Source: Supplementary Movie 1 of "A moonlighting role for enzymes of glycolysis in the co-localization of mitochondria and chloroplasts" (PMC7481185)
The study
The authors map protein interactions of the cytosolic glycolytic enzymes of Arabidopsis thaliana, and use live confocal imaging to examine the position and movement of mitochondria relative to chloroplasts in wild type and in mutants of phosphoglycerate mutase or enolase.

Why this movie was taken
It is the wild-type (Col-0) reference for the mutant movies; no treatment is mentioned. Leaf cells express a mitochondrially targeted GFP under the UBIQUITIN10 promoter. Cyan is mitochondria (GFP); magenta is chloroplast autofluorescence, collected at 600-700 nm. Single merged panel, 63x water objective. According to the methods, frames are 0.86 s apart for about 1 min; the printed clock runs from 0 to 58 s over 69 frames. A white scale bar is at lower right, but its length is not given. Whether this recording was made in the middle of the day or of the night is not stated.

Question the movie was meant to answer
In wild-type leaf cells, how do mitochondria move over about a minute, and where are they relative to the chloroplasts?

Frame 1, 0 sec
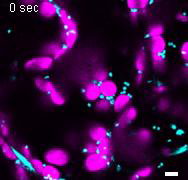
These leaf cells, probably mesophyll, confine most of their cytoplasm to a thin layer between plasma membrane and central vacuole, so chloroplasts and mitochondria share a narrow space. Chloroplasts fix carbon, while mitochondria respire pyruvate and other substrates and process photorespiratory glycine; cytosolic glycolysis, including phosphoglycerate mutase and enolase, links the two. In plants generally, myosin XI motors carry mitochondria along actin, and chloroplasts move more slowly. This wild-type recording sets the baseline for whether mitochondria stay beside chloroplasts or travel away, before asking whether losing either enzyme changes that.

At the start, the chloroplasts line curved cell edges and gather in clusters, round where seen face-on and narrow where seen edge-on, around dark regions that are probably mostly vacuole. The mitochondria are mainly small, separate, punctate organelles. Many lie against chloroplast margins or in the crevices between neighbouring chloroplasts, as in the central cluster, while others sit with no chloroplast beside them in this plane. Overlap with chloroplast signal may mean a mitochondrion lies above or below. Two long, spindle-shaped GFP-channel bodies are much larger than these mitochondria; their identity is uncertain. Proximity in one frame could reflect tethering or simple crowding, and only movement can begin to separate these.

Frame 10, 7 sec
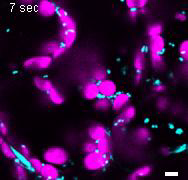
The mitochondria split into two behaviours while the chloroplasts hold their arrangement, apart from a slight drift shared by the whole field. Some mitochondria stay put or only shuffle at a chloroplast surface: those in the central crevice draw into a nearly continuous row, and a branched group on another chloroplast's edge rearranges into a curve without leaving. Others travel. Just beyond the central cluster, a pair moves away over about 5 s and dims as it leaves the focal plane, while its neighbour stays at the chloroplast. Another mitochondrion slides along a chloroplast for a few seconds, then disappears from its edge.

This selective motion fits myosin-driven transport along actin better than bulk streaming, which should carry neighbours together. The lingering ones may be tethered, or merely wedged between chloroplasts; contact is clearly not permanent for all. The spindle-shaped bodies do not move relative to their surroundings, unlike transported mitochondria.

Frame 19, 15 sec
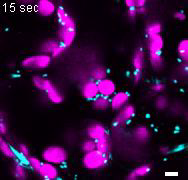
The mitochondria reshuffle around chloroplasts that keep their arrangement, and this interval shows that proximity need not mean fixed attachment. In the central cluster the row gathers into a clump under one chloroplast by 8-12 s, then spreads into beads along its edge by 14-15 s, while a tilted chloroplast beside it loses nearly all its mitochondria except one at its tip. Two mitochondria come into focus in the gap beside the cluster at 8-9 s, perhaps the pair lost earlier, and creep toward the edge-on chloroplast; another reaches a cluster chloroplast's rim at 11 s and is lost about a second later. A pair beside the edge-on chloroplast, nearly halted by 11 s, then moves along it within about 2 s, after which most of its signal is lost, probably out of focus.

Away from visible chloroplasts, some isolated mitochondria barely shift, so lingering alone cannot prove tethering; a chloroplast above or below remains possible. The fast runs fit myosin pulling on actin, but local shuffling need not: in Arabidopsis mesophyll protoplasts, disrupting actin abolishes directional travel while mitochondria still wiggle on chloroplasts (PMC7935954). The smaller spindle bulges at 12-13 s and a small mitochondrion emerges beside its end by 14 s, so its changing outline probably reflects mitochondria passing over it.

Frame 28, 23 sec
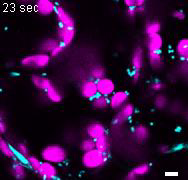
The mitochondria keep exchanging places around stationary chloroplasts, and the groups beside a chloroplast now outlast some of their members' positions. Along the edge-on chloroplast, the arrivals from the gap join those already there from about 17 s and form a bent chain by 20-23 s; whether they fused or merely touch cannot be resolved. Others collect in the gap between two chloroplasts after 17 s and linger there, while the row in the central crevice compacts into a clump. A mitochondrion that had rested just beyond the central cluster since the start moves at 18 s to the rim visited at 11 s, overlies it at 19 s and fades by 20 s. At the oblique chloroplast below, one mitochondrion runs along the face to the tip at 16-18 s, and a rod leaves the margin as another approaches, so an occupied edge can hide turnover.

Away from visible chloroplasts, one of a close pair is lost by 18-19 s while the other holds its place. Such uneven motion mixes runs that fit myosin transport on actin with long stops, which capture or crowding near chloroplasts may prolong but cannot fully explain.

Two rod-like mitochondria bulge from the larger spindle, separate by 18 s and run to one end by 20 s, so mitochondria probably travel over or beside this body.

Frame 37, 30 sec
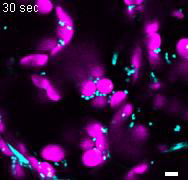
The mitochondria show directed travel along what looks like a shared route. Two dim spots enter the gap beside the central cluster at 24 s and sharpen into one elongated signal by 25 s, probably mitochondria in tandem. They move at about half a chloroplast diameter per second, run along a chloroplast's rim at 28 s and persist as spots over it until about 30 s. Another elongated signal appears at almost the same entry point by 29-30 s. This repeat suggests a common actin track, perhaps in a cytoplasmic strand, although local streaming could also carry both; fast movement during scanning may exaggerate their length.

A small mitochondrion leaves the tip of the central cluster's tilted chloroplast after 28 s and heads toward the group on the edge-on chloroplast, fading beside it by 30 s; the group reshapes but stays. In the lower cluster, another mitochondrion moves across the chloroplasts at 26-28 s and stops at their margin. In the central crevice, the clump spreads back into a beaded row under one chloroplast. Between two chloroplasts farther out, several mitochondria form a chain at 25 s, bunch by 27 s and separate at 30 s, so that clustering was reversible rather than lasting fusion.

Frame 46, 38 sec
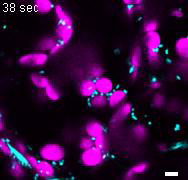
The mitochondria now pass from one chloroplast to another, so a stop beside a chloroplast can be one stage of a longer journey. A bright pair leaves the margin of the lower cluster at about 32 s, crosses to the oblique chloroplast by 33 s and runs along it at 34 s. By 36 s it probably reaches the tip, where two separate rods have lined up into a hooked chain; a beaded chain remains there at 38 s.

The second elongated signal advances fairly steadily, at about 0.3 chloroplast diameters per second, runs along the same rim at 34-36 s and is lost by 37 s. This repeat strengthens the case for a shared actin track, although local streaming is not excluded.

Other mitochondria rearrange without dispersing. The crevice row spreads both ways: one end swings around the dimmer chloroplast beneath, and the other extends onto the tilted chloroplast. From 33 s one bead leaves the row and moves over a cluster chloroplast's face, reaching its middle by 37 s and slowing there. The edge-on chloroplast's group draws in against it. The chloroplasts barely move, so mitochondrial transport accounts for most changes in contact.

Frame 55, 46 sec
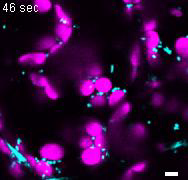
The mitochondria keep using the shared route into the central cluster, while two long-lasting chloroplast-side groups are lost from view. A third mitochondrion sharpens in the gap at 39 s, nears the same chloroplast by 41 s and is probably the spot over its rim at 43 s, gone within a second; a fourth, rod-shaped, appears on that path at 46 s. Staggered arrivals at one rim make a persistent actin track, or a narrow cytoplasmic strand around one, more likely.

Between two chloroplasts farther out, mitochondria enter in file after 43 s; the leaders slow and followers probably catch up, giving a clump by 46 s. Queuing can therefore gather mitochondria without tethering.

The edge-on chloroplast's group shifts slightly and fades from 41 to 44 s, and the oblique chloroplast's hooked chain compacts and vanishes by 46 s. With the chloroplasts still in focus, both probably moved in depth, so these associations last only tens of seconds or less in this plane. Others persist: mitochondria line up along a central-cluster chloroplast's upper margin.

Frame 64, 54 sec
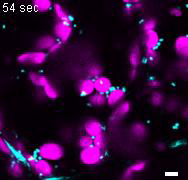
The mitochondria relocate as groups and singly without leaving the chloroplasts, so contact can persist while its position changes. Between the two chloroplasts near the larger spindle, the strung-out row draws together toward one end of the gap by 49-51 s, then bends around the end of one chloroplast as a compact clump by 53-54 s. Their shared direction suggests a common actin track or local streaming, with contacts between mitochondria perhaps helping to keep them together. In the central cluster, the mitochondrion that has lain over one chloroplast's face since 34 s crosses the junction at 47 s and then stays over the next chloroplast's face from 48 s.

The fourth traveller reaches that chloroplast's rim at 48 s, overlies it at 49 s and is lost within a second, as its predecessors were, reinforcing the shared route. Crevice mitochondria slide onto the tilted chloroplast and lengthen its row, while a bright mitochondrion appears at another chloroplast's edge by 50-51 s and stays. On the farther chloroplast stack, the clump disperses: some mitochondria line one margin by 54 s, while others pause nearby.

Two mitochondria wedged between stacked chloroplasts scarcely move, but so do several with no chloroplast in view; confinement or tethering could explain the former, and stillness alone cannot choose.

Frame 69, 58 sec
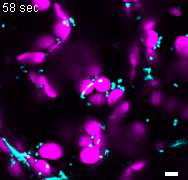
The mitochondria now change shape as well as position. At the edge of a central-cluster chloroplast, the bright mitochondrial signal extends across the chloroplast face from 55 s and is a thin, hooked thread by 56-58 s, about one chloroplast diameter long. Because the thread persists, scan distortion is unlikely. One mitochondrion may have been drawn out by motor pulling against an anchored end, or several may lie in file: the thread follows the path one mitochondrion took over this face at 33-47 s, and at 57-58 s another spot ahead of it steps onto the next chloroplast as that one did.

On the tilted chloroplast, the row opens into a looser group: some mitochondria move outward while others hold the margin. Below the farther stack, a pair moves down after 56 s to touch or nearly touch a body that had stayed in place; fusion is unresolved. The clump near the larger spindle strings out to the spindle's end by 55 s, then breaks into separate beads, confirming that such gatherings are reversible.

Over the minute, wild-type mitochondria frequently visit, line and leave nearly stationary chloroplasts, with some contacts lasting. This supports dynamic association, but cannot separate tethering from crowding.

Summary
In these wild-type leaf cells, mitochondria moved as small, mostly separate organelles among chloroplasts that kept their arrangement apart from a slow drift of the whole field. By 7 s some mitochondria lingered at chloroplast surfaces while others left. The central crevice row clumped at 8-12 s, beaded at 15 s, clumped again at 23 s and spread by 30 s. Mitochondria reached the same chloroplast rim at about 11, 19, 28, 35, 43 and 48 s; the last four arrivals shared one path through the gap, at roughly 0.3-0.5 chloroplast diameters per second. At 32-36 s a pair crossed between chloroplasts, and at 33-48 s one mitochondrion moved over one chloroplast's face and onto the next. Groups formed and dispersed between 25 and 58 s, and two chloroplast-side groups were lost at 41-46 s, probably out of focus. A thread-like mitochondrial signal crossed a chloroplast face at 56-58 s.

The directed runs fit what is known elsewhere of myosin XI transport on actin, although no cytoskeletal marker was imaged and streaming may contribute. Local shuffling may have another basis: in Arabidopsis mesophyll protoplasts, wiggling beside chloroplasts continues when actin is disrupted (PMC7935954). Such visits could ease metabolite exchange between the organelles, but no metabolic activity was measured.

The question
Wild-type mitochondria mix pauses, local shuffling and fast directed runs. Many lie at chloroplast margins or in crevices (0, 15, 30 and 46 s). Individuals arrive, pass between chloroplasts and leave (25-48 s), while some contacts last much or all of the minute, as between stacked chloroplasts and at the tip of the tilted chloroplast. Isolated mitochondria with no chloroplast in view can be just as still: one shifts by less than a tenth of a chloroplast diameter in 58 s. The movie answers the question partly: it shows dynamic, frequent association clearly. One focal plane misses chloroplasts above or below and loses mitochondria moving in depth. Without a known scale, absolute speeds cannot be given; without tracking every mitochondrion, the fraction associated is unknown. For comparison, in protoplasts about 42% stayed with a chloroplast over 30 s, 41% did so part of the time and 17% not at all (PMC7935954). A later paper states that a phosphoglycerate mutase, enolase and pyruvate kinase complex is important for tethering (PMC9553893), but this movie cannot separate tethering from crowding and says nothing about the mutants.

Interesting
The spindle-shaped GFP-channel bodies stay in place while mitochondria pass over or beside them (14-21 s), which probably explains their changing outlines. The larger looks longer and frayed by 58 s, when a string of mitochondria reaches its end; another elongated body enters as the field drifts. They could be wall or stomatal-ledge autofluorescence, mislocalised GFP, or packed mitochondria. Identity: low confidence. Test with untransformed leaves, spectral imaging, a mitochondrial dye and z-stacks.

Four successive arrivals take similar paths to one chloroplast rim at 24-49 s, the first probably two mitochondria in tandem. This could mean a persistent actin track or cytoplasmic strand. Shared route: fairly confident; actin: moderate. Test with an actin marker, latrunculin B and myosin XI mutants, using another organelle marker to detect streaming.

A thread appears across a chloroplast at 56-58 s, along a path another mitochondrion took at 33-47 s. It could be one mitochondrion stretched between a motor and an anchor, perhaps increasing contact with the chloroplast, or several in file on a track. Stretching: low confidence. Test with faster super-resolution imaging, matrix photoconversion and a chloroplast-envelope marker.

